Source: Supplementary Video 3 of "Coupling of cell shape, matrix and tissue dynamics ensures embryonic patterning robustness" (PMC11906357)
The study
The authors combine live imaging, cell tracking, perturbations and simulations to study how two cell types, epiblast (EPI) and primitive endoderm (PrE), which start intermixed in the inner cell mass of the mouse blastocyst, become arranged in space.

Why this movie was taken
Isolated inner cell masses are small and round, which limits analysis of cells in the interior, and cell outlines were needed. Enlarged (3×) mosaic blastocysts were made by aggregating one fluorescent 8-cell embryo (PdgfraH2B-GFP; mTmG) with two unlabelled wild-type embryos, so only some cells are labelled. No drug or mutation is stated. Green: PdgfraH2B-GFP, a nuclear reporter of PrE fate (high in PrE, low in EPI). Magenta: membrane tdTomato, outlining cells from the fluorescent embryo. Grey: brightfield, which the authors use to locate the surface of the fluid cavity. Single merged panel; confocal imaging every 20 min. The printed clock (h:min) runs from 00:00, the start of imaging at stage E3.5 + 3 h, to 17:00. Scale bar 20 µm.

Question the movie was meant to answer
How do the shapes and positions of individual labelled cells, with or without the PrE reporter, change over time in the blastocyst?

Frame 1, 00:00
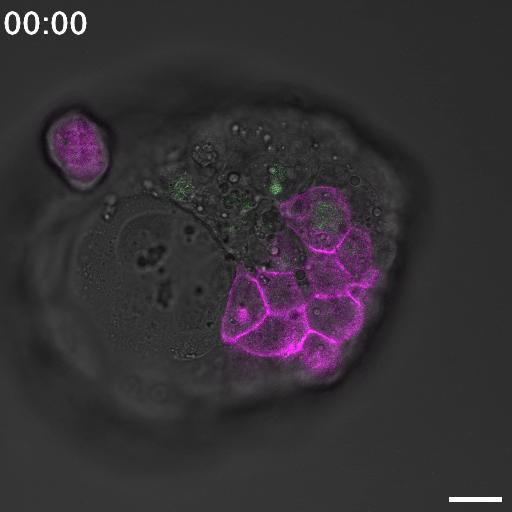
The inner cell mass of this blastocyst is at the stage when EPI and PrE precursors are normally still intermixed, before PrE collects as an epithelium along the fluid cavity and EPI lies between it and the polar trophectoderm. From other work, FGF/ERK signalling pushes cells toward PrE and NANOG supports EPI; sorting is thought to involve directed movement, differences in adhesion, surface tension and polarity, and retention of PrE cells at the cavity. The mosaic tests how individual cells get there: membrane tdTomato outlines only the cells from one of three embryos, so their shapes can be read even deep in the tissue.

The cavity is already large, and the labelled cells still form a mostly coherent patch, packed into polygons with straight shared contacts. One outlined cell carries a weak nuclear PdgfraH2B-GFP signal, and it lies away from the cavity, with a tapered extension pointing into the inner cell mass. It is probably an early PrE-biased cell, not yet sorted. A labelled cell bordering the cavity shows no clear reporter, so position and reporter level do not yet match. Some outer labelled cells are probably trophectoderm. Faint GFP-channel patches among unlabelled cells are ambiguous, since wild-type cells lack the reporter, and may be autofluorescence.

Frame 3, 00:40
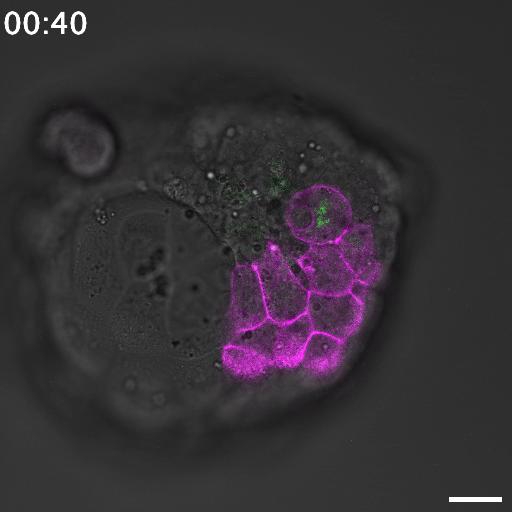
The weak PdgfraH2B-GFP cell has entered mitosis, still away from the cavity. At 00:20 it is polygonal with a diffuse nucleus; by 00:40 it has rounded and pulled in its pointed outline, and its H2B signal has condensed into an irregular bar, consistent with prometaphase or metaphase. Mitotic cells generally round by raising cortical tension and loosening adhesion. The brighter signal therefore mostly reports compacted chromatin, not a jump in PrE commitment. The taper I noted earlier held a round, membrane-bounded vacuole-like compartment, so it is weak evidence for migration.

Nearer the cavity, a labelled cell without clear reporter seems to lengthen into a narrow, bright-tipped process, but this is probably not a new protrusion. Another optical plane of this embryo shows a small, vesicle-rich, reporter-bearing cell sitting on it throughout 00:00-00:40, where the faint labelled profile lay, with the cell's corner wedged alongside. A shift of plane would bring that corner and the neighbour's edge into view. The cavity-bordering cell changes from wedge to more columnar, while a bright profile newly visible at the patch's outer edge is probably trophectoderm entering the plane.

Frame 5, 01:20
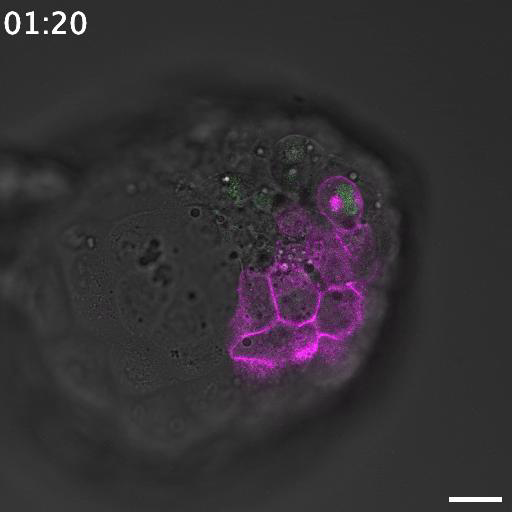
The PdgfraH2B-GFP cell has divided, leaving two daughters still away from the cavity, at least one of them reporter-bearing. At 01:00 the mother lengthens and its compact chromatin lies at the end opposite the vacuole, consistent with anaphase or telophase with the sister set outside the plane. By 01:20 a much smaller cell holds a broader, more diffuse H2B signal, as expected when chromatin decondenses. A bright tdTomato focus beside this nucleus is probably internal membrane regrouping after division, or perhaps a midbody remnant. The faint labelled profile toward the inner cell mass is very probably the sister: in another optical plane of this embryo it is a rounded cell with a matching bright tdTomato focus. The daughters lie side by side at different distances from the cavity, so division alone can change a cell's position without migration.

The apparent process on the cell nearer the cavity is now replaced by a blunt edge beside membrane-labelled vesicles, which belong to the small vesicle-rich neighbour. Sustained directed movement is therefore not supported. The cavity-bordering cell keeps its position without clear reporter.

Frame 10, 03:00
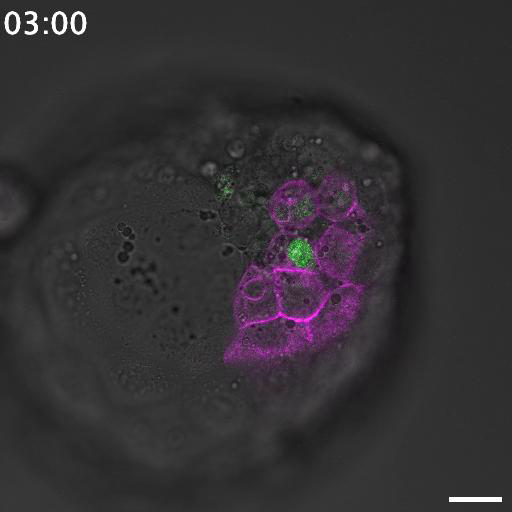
A second, more strongly PrE-biased cell comes into view: between the two reporter-weak cells and the coherent labelled patch, a vesicle-rich cell shows a bright PdgfraH2B-GFP nucleus. The signal grows from faint at 02:20 to a full nucleus by 03:00, mainly because the nucleus enters the focal plane. Views of this cell in other planes show that it was already there with a weaker reporter; in them its nuclear signal still rises about 1.5-fold over these 40 minutes, so real Pdgfra reporter accumulation probably contributes. The vesicles seen at 01:20 belong to this cell. It lies near the cavity, but is not clearly at its surface.

The sister now forms a rounded profile with a faint reporter-bearing nucleus, supporting inheritance of reporter by both daughters. Its neighbour's nuclear signal fades, perhaps through chromatin decondensation and focal shift.

The cavity-bordering cell, still without clear reporter, shows a new membrane-bounded ring at 03:00, probably a large vacuole either forming or entering the plane. Its position is otherwise stable, so sorting toward the cavity is not yet evident.

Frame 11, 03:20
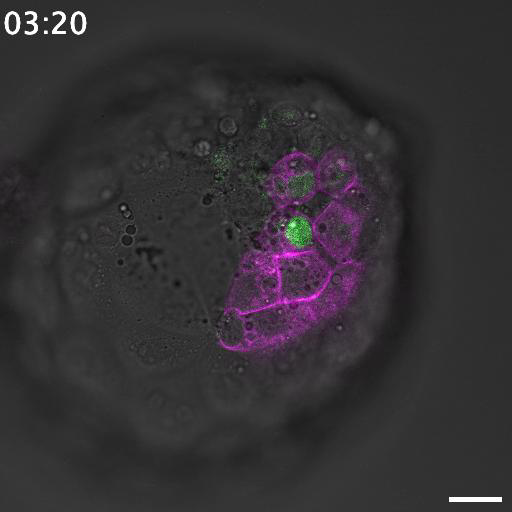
The labelled group largely keeps its arrangement: cells and cavity contents shift together by roughly 8 µm, so the whole embryo has moved or turned slightly and no cell has clearly sorted. The strongly PrE-biased cell keeps its place between the same neighbours, with its PdgfraH2B-GFP nucleus on the side away from the cavity and vesicle-rich cytoplasm reaching toward it. That asymmetry could reflect early polarity or protrusion, but its cavity-side membrane is too indistinct to show contact. In the reporter-weak cell nearer the cavity, the nucleus is better defined but still dim, fitting an interphase nucleus in better focus rather than rising PrE commitment.

The large ring in the cavity-bordering cell is replaced by clustered membrane vesicles and a smaller compartment; it may have reorganised or left the plane. At the cavity-side end of the probable trophectoderm, a clear compartment about 10 µm across appears, membrane-bounded along part of its edge. It may be a vacuole, bleb or newly sectioned cell end.

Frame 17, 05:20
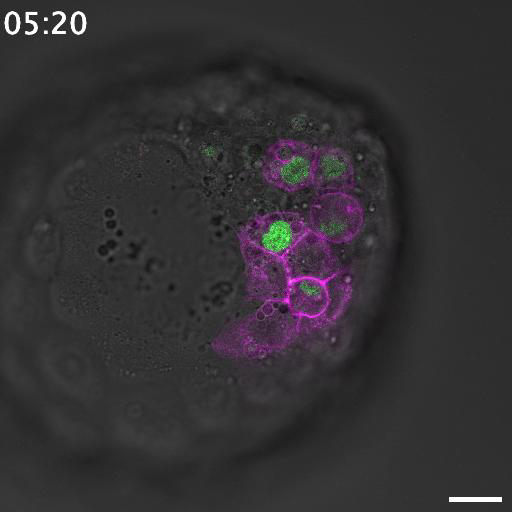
The strongly PrE-biased cell now reaches the cavity, the first cell here to move in the direction sorting predicts. From about 04:20 its PdgfraH2B-GFP nucleus shifts roughly 5-7 µm cavityward relative to the labelled cells around it, and the nucleus comes to lie over the cavity-bordering neighbour. By 05:20 the cell's vesicle-rich cytoplasm spreads into a wedge ending at the cavity edge. The nucleus trails the cytoplasm, which fits protrusion followed by translocation; another optical plane shows the cell's cavity-side edge drawn into a point from about 04:40. Retreat of the cavity margin and tissue rotation probably contribute. Whether it will be retained there is still open.

Two other labelled cells round up, probably for mitosis. The polygonal cell on the outer side, which the study treats as EPI because its reporter is low, becomes nearly circular, about 20 µm across, with a faint reporter patch. Deeper in the patch, another rounds between 04:40 and 05:00 within a taut membrane, and a compact, off-centre reporter signal appears by 05:20, possibly condensed chromatin or a nucleus entering focus. This cell emerges within my long "trophectoderm" profile, which therefore probably contained more than one cell.

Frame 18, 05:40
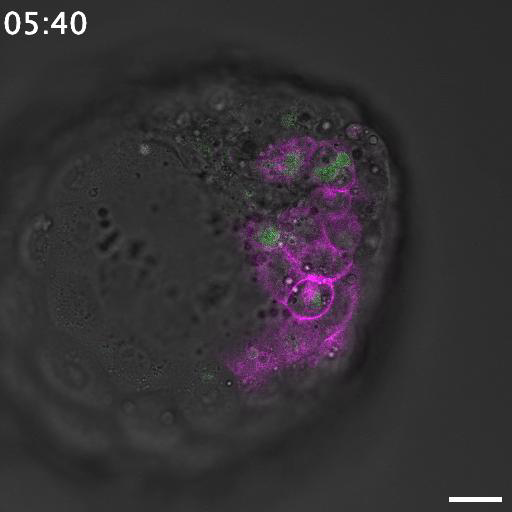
The tissue is probably being reorganised mostly by division this interval, while the PrE-biased cell holds its place at the cavity. The large rounded cell on the outer side is gone, replaced by two smaller membrane-outlined profiles, as expected if it divided. Without two reporter-bearing nuclei this is not proven, because the focal plane has clearly shifted.

That shift also explains why the PrE-biased cell's PdgfraH2B-GFP nucleus looks smaller and dimmer: stable H2B-GFP would not be lost in 20 minutes. The nucleus still lies at the cavity margin, which fits early retention there.

Deeper in the patch, the other round cell stays taut, but its reporter is now diffuse beside a central tdTomato cluster, probably internal membranes. No chromosome separation is visible, so mitosis remains uncertain.

Among the reporter-weak cells, the outer one shows an elongated, two-lobed H2B signal. This may be mitotic chromatin or a nucleus indented by vacuoles; if this cell came from the earlier division, another mitosis would be unusually soon.

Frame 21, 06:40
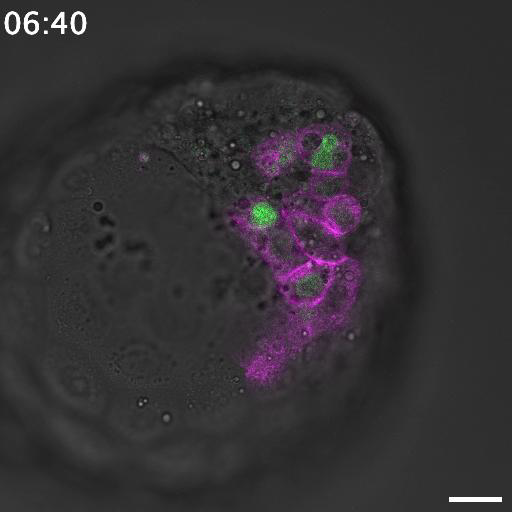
The PrE-biased cell is holding its place at the cavity, now for more than an hour, which supports retention there. Its PdgfraH2B-GFP nucleus stays at the margin, next to the reporter-negative cavity-bordering cell, while its cytoplasm tapers toward the fluid. The nucleus looks larger and much brighter by 06:20; return to the focal plane explains most of this, though some reporter accumulation is possible.

Deeper in the patch, the taut round cell relaxes over the hour into a wedge fitted against its neighbours. Its tdTomato cluster disperses and a broad, dim reporter nucleus fills in, as expected of a cell settling into interphase. No sister is identifiable, so division remains unproven. On the outer side, a small cell rounds up, but its nucleus stays diffuse.

The lobed nucleus in the outer reporter-weak cell persists throughout, squeezed between vacuoles. It is therefore probably an indented interphase nucleus, not the mitosis I considered at 05:40.

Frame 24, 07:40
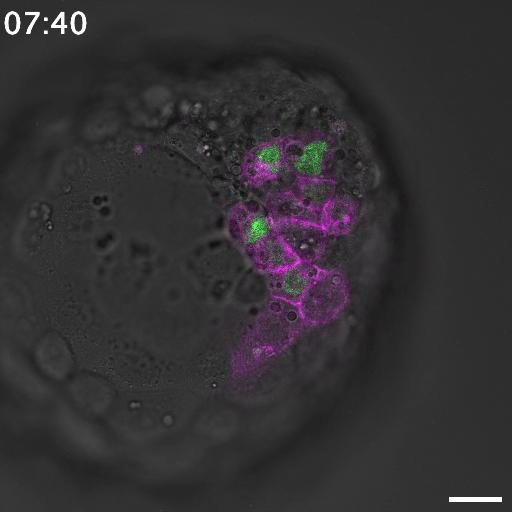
The strongly PrE-biased cell stays at the cavity and seems to enlarge its exposed surface: its tapered cytoplasm becomes a blunt, vacuole-containing end facing the fluid by 07:40. Its PdgfraH2B-GFP nucleus dims at 07:00 and recovers by 07:20, so that dip is focal drift. Two hours of retention fits stabilisation at the cavity, perhaps by polarity or adhesion, which this movie does not report.

The reporter-weak cell nearer the cavity now shows a compact, clearly reporter-positive nucleus. It brightens over the hour; better focus probably dominates, but real Pdgfra upregulation could contribute. It keeps pace with its neighbours and has not visibly sorted.

The small outer cell goes from round to angular without dividing, so its rounding was probably not mitotic entry. A membrane partition emerges within the long probable trophectoderm profile, separating a stretched cell along the cavity from a rounder outer one. This supports my earlier inference of several cells, though it need not be a new division.

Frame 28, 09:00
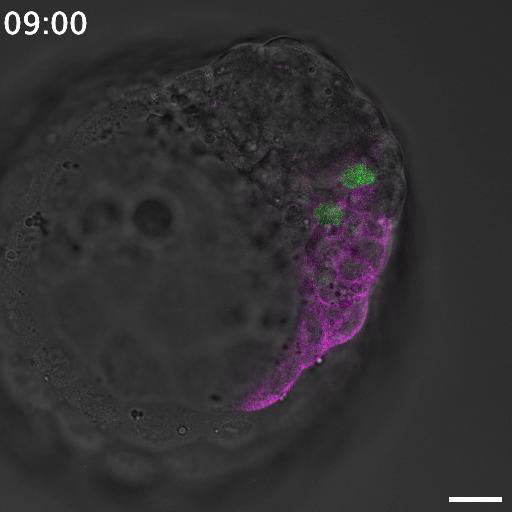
The strongly PrE-biased cell stays at the cavity until at least 08:40, over three hours after arriving, so retention is well supported. By 08:20 its PdgfraH2B-GFP nucleus is elongated and curves around a vacuole-like compartment, as a soft interphase nucleus would when crowded.

The outer reporter-positive cell may have died: its large nucleus at 08:00 is replaced at 08:20 by small, bright H2B-GFP fragments, one of them against a membrane-bounded body at the embryo's outer side. Apoptosis fits, and has been proposed to remove PrE cells that fail to reach the cavity in time (PMC6912163), but a focal shift could instead reveal older debris.

The probable trophectoderm shortens, then appears as rounded cells joined by narrow contacts, while neighbouring outer cells bulge. By 09:00 a thin labelled layer stretches along the cavity, strengthening its trophectoderm identity. A brief contraction and re-expansion is possible, but the embryo has clearly turned or changed plane by 09:00. The two visible reporter nuclei cannot be matched to earlier cells, so their positions are not evidence of sorting or its reversal.

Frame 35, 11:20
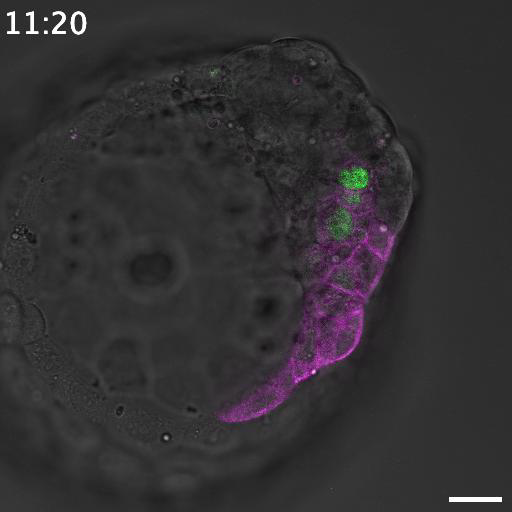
A PrE-biased cell away from the cavity has probably divided, adding reporter-bearing cells inside the tissue rather than at the surface. Its bright PdgfraH2B-GFP nucleus is rounded at 09:20, compresses into a bar or wedge at 09:40, and gives way to two compact masses by 10:00, fitting metaphase then anaphase or telophase. By 10:40 one has become a large round nucleus, while the other stays smaller and fades by 11:20. The second is probably a sister nucleus leaving the focal plane, although a fragment from a dying cell is possible.

The dimmer reporter-positive neighbour becomes more oval and stays separated from the cavity by unlabelled cells. Neither lineage sorts cavityward here, and I still cannot link them to the cell retained at the cavity before 09:00.

The thin labelled trophectoderm reaches several micrometres farther around the cavity as the opposite wall shifts outward, so fluid accumulation is probably stretching it; embryo movement may contribute.

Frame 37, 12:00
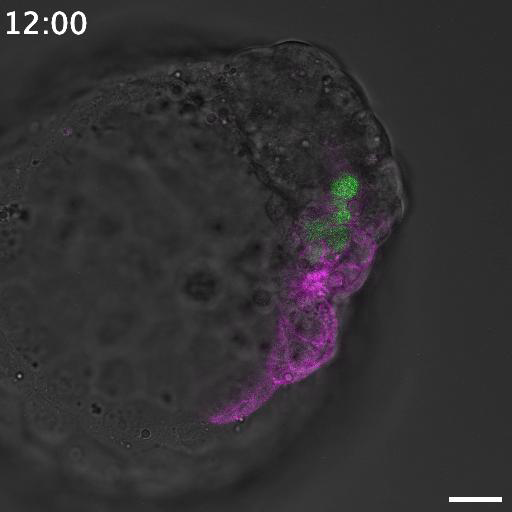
The PrE-biased cells remain inside the tissue, and the main visible change is in the labelled patch beneath them. One cell there, without a clear PdgfraH2B-GFP signal, goes from polygonal to rounded with a taut membrane at 11:40. Its nuclear region stays diffuse, so mitotic rounding is possible but unproven. By 12:00 it is replaced by a dense tdTomato patch beside a deep notch between outer cells. This could be crowded membranes drawn together by local contraction, or a cell face cut obliquely as the embryo turned; the wholesale change in outlines favours a large turning contribution.

The small reporter nucleus that faded at 11:20 sits within its own membrane outline at 11:40 and brightens by 12:00, which favours an intact sister over an apoptotic fragment. Below it, two dim reporter patches replace one oval nucleus. With no condensed chromatin seen, a second nucleus entering the plane is likelier than division. Unlabelled cells still appear to separate this group from the cavity, so sorting is not evident.

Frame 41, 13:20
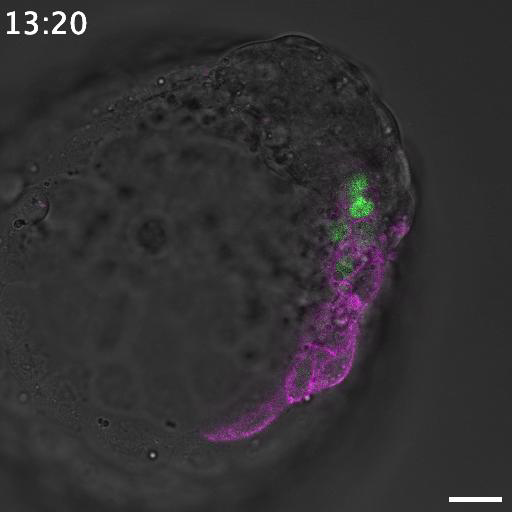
The cavity is probably still expanding and pulling the labelled trophectoderm into a thinner sheet: its free strip lengthens from about 29 to 36 µm and narrows, while the adjoining outer cells shift outward by several micrometres and the deep notch between them opens. Turning of the embryo probably contributes. The dense tdTomato patch loosens by 12:40 and is gradually replaced by separate cell outlines, so it was a transient or oblique view of crowded membranes rather than a lasting contraction. Straight contacts now divide the cells beside the strip, without evidence of division.

Among PrE-biased cells, the smaller putative sister nucleus enlarges and becomes the brightest by 13:20 as its partner dims. This further supports an intact daughter; the opposite changes fit nuclei moving through the focal plane better than changing Pdgfra expression. Below them, a weak reporter nucleus emerges within a membrane-outlined cell, probably also entering the plane. The dim cavity-side nucleus now appears closer to the fluid, but the margin is indistinct and has itself moved, so active sorting is not established.

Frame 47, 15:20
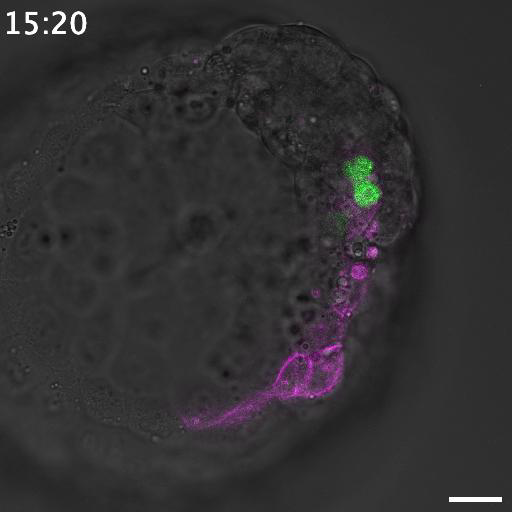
A weak PdgfraH2B-GFP cell between the bright pair and the trophectoderm may be dying. It keeps its outline and dim nucleus until 14:20, but by 14:40 both give way to clustered tdTomato vesicles, and by 15:00 to separate round bodies about 4-6 µm across beside refractile vacuoles. Rounded, membrane-rich fragments fit apoptosis, which has been proposed to remove PrE cells that fail to reach the cavity in time (PMC6912163). However, no condensed H2B-GFP fragments appear, and the neighbouring outer cell also narrows and fades, so these could be vesicles or debris revealed as the embryo turns.

The two bright PrE-biased nuclei remain adjacent: the upper one fades by 14:20, then recovers by 15:20 to nearly match its partner. That reversal fits focal movement and supports intact sisters. Neither clearly advances to the cavity, and their dim cavity-side neighbour fades without visible sorting.

The trophectoderm strip lengthens little now, so the earlier stretching has slowed or its far end is out of plane.

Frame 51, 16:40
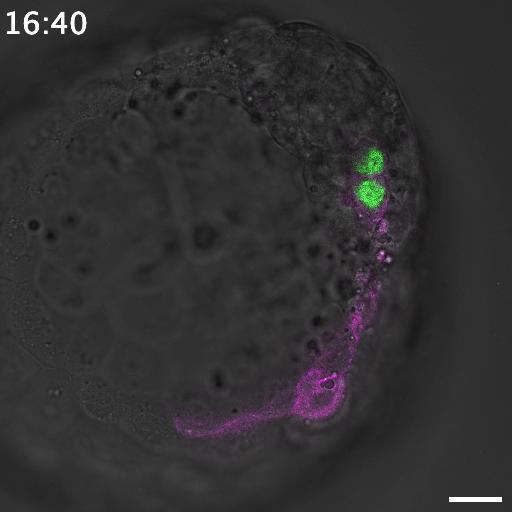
The mural side of the blastocyst is probably still being stretched as the cavity expands. The outer labelled cells move outward by about 8 µm and the free trophectoderm strip lengthens from roughly 35 to 45 µm, so the pause I noted at 15:20 did not last. Some of that gain comes from the cell at its base giving way in this plane: the two adjoining outer cells overlap by 16:00 and read as one rounded outline with a vacuole by 16:40. One cell probably slid beneath the other or left the plane; fusion is not supported.

The round tdTomato bodies shrink or disappear by 16:00, leaving small foci and a thin, drawn-out strand of membrane. Clearance of apoptotic debris by neighbours would fit, but so would focal drift, so cell death remains unproven.

The two bright PdgfraH2B-GFP nuclei separate slightly, with a gap now dividing them, consistent with two intact interphase cells. They stay inside the tissue, while their dim cavity-side neighbour fades from view; neither sorts cavityward.

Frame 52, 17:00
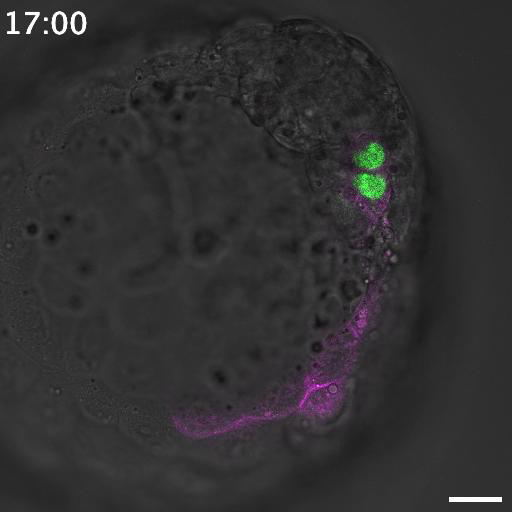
The two PrE-biased cells end the movie as intact neighbours still inside the tissue, so this pair gives no evidence of completed sorting. Both PdgfraH2B-GFP nuclei shift about 2-3 µm toward the bulk of the inner cell mass, along the embryo's wall rather than toward the cavity, and the cells' membranes draw into a clearer taper facing the trophectoderm. Nearby tdTomato debris moves less and in a different direction, so local rearrangement is possible, although the inner cell mass margin has also changed outline, suggesting some turning. The tdTomato patch just below the pair fades, which could be clearance or focal drift.

At the base of the trophectoderm strip, the rounded outline resolves into a bright, angled membrane contact beside the vacuole, with a second cell above it. This supports overlapping cells rather than the loss of one. The strip barely lengthens, so little further stretching is visible.

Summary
The inner cell mass sorts while its cells divide, change shape and may die, and while the cavity enlarges. At 00:00 the outlined cells are mostly compact polygons, and one weak PdgfraH2B-GFP cell lies away from the fluid. It rounds at 00:40 and has divided by 01:20 into two reporter-weak daughters. A strongly PrE-biased cell, already present outside this plane, comes into view by 03:00. Between 04:20 and 05:20 its vesicle-rich cytoplasm reaches the cavity and its nucleus follows; it stays there until at least 08:40. This fits protrusion, translocation and retention, with tissue movement probably contributing. In views that follow this cell from plane to plane, its nuclear reporter rises roughly threefold between 02:00 and 07:40, so PrE identity is probably being reinforced as it sorts. By 07:40 several more reporter-bearing nuclei are visible, through focal change, some real upregulation, or both.

The view changes markedly at 09:00, breaking cell identities. Another reporter-bearing cell probably divides between 09:40 and 10:00; two bright nuclei, probably its daughters, end side by side within the tissue at 17:00. Meanwhile labelled trophectoderm thins and lengthens along the cavity, consistent with stretching by accumulating fluid.

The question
The movie answers the question partly. Labelled cells change from polygons to rounded, wedge-shaped, tapered or stretched forms. The best example of sorting is the strongly reporter-positive cell, set back at 03:20, at the cavity by 05:20 and still there at 07:40, with a blunt face toward the fluid. A low-reporter cell on the outer side, treated as EPI by the study, instead goes from polygon to a 20 µm sphere at 05:20, then to smaller profiles as if it divided, without approaching the cavity. The sorting cell's reporter-negative neighbour keeps a fairly stable position at the cavity through 06:40, so low reporter does not mean immediate departure from it. Other reporter-positive cells stay inside, including the final pair from 12:00 to 17:00. One optical plane, embryo turning and the break at 09:00 prevent complete tracks, and final EPI–PrE segregation is not shown.

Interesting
1. The sorting cell's vesicles lie cavityward of its nucleus (03:20–05:20), and its cavity-side edge is pointed from about 04:40. Earlier work found no protrusions suggestive of mesenchymal migration in sorting PrE precursors (PMC8896887), so this cell is notable. Apical trafficking might precede cavity contact and support retention. The arrangement is clear, its function speculative. The study's other movies report failed segregation after aPKC inhibition and in Rac1 knockouts, which fits a need for polarity and protrusion but cannot separate arrival from retention. Imaging RAB11, aPKC and F-actin in 3D, with acute inhibition before or after cavity contact, would.

2. Two probable sisters remain adjacent inside the tissue for about seven hours with similar final PdgfraH2B-GFP signals, and the two daughters of the first division also stay neighbours until 08:00. Division may spread PrE-biased cells locally before sorting; equal signals may merely reflect inherited stable H2B-GFP. Confidence is moderate for division, low for its role. Volumetric lineage tracking with a destabilised Pdgfra reporter would separate inheritance from new expression.

3. Reporter fragments at 08:20 and round membrane bodies near 15:00 suggest loss of outer or poorly placed cells, perhaps through apoptosis and clearance by neighbours. Confidence is low because the plane shifts. A live caspase reporter with 3D imaging, and caspase inhibition, would test death and whether survivors still sort.

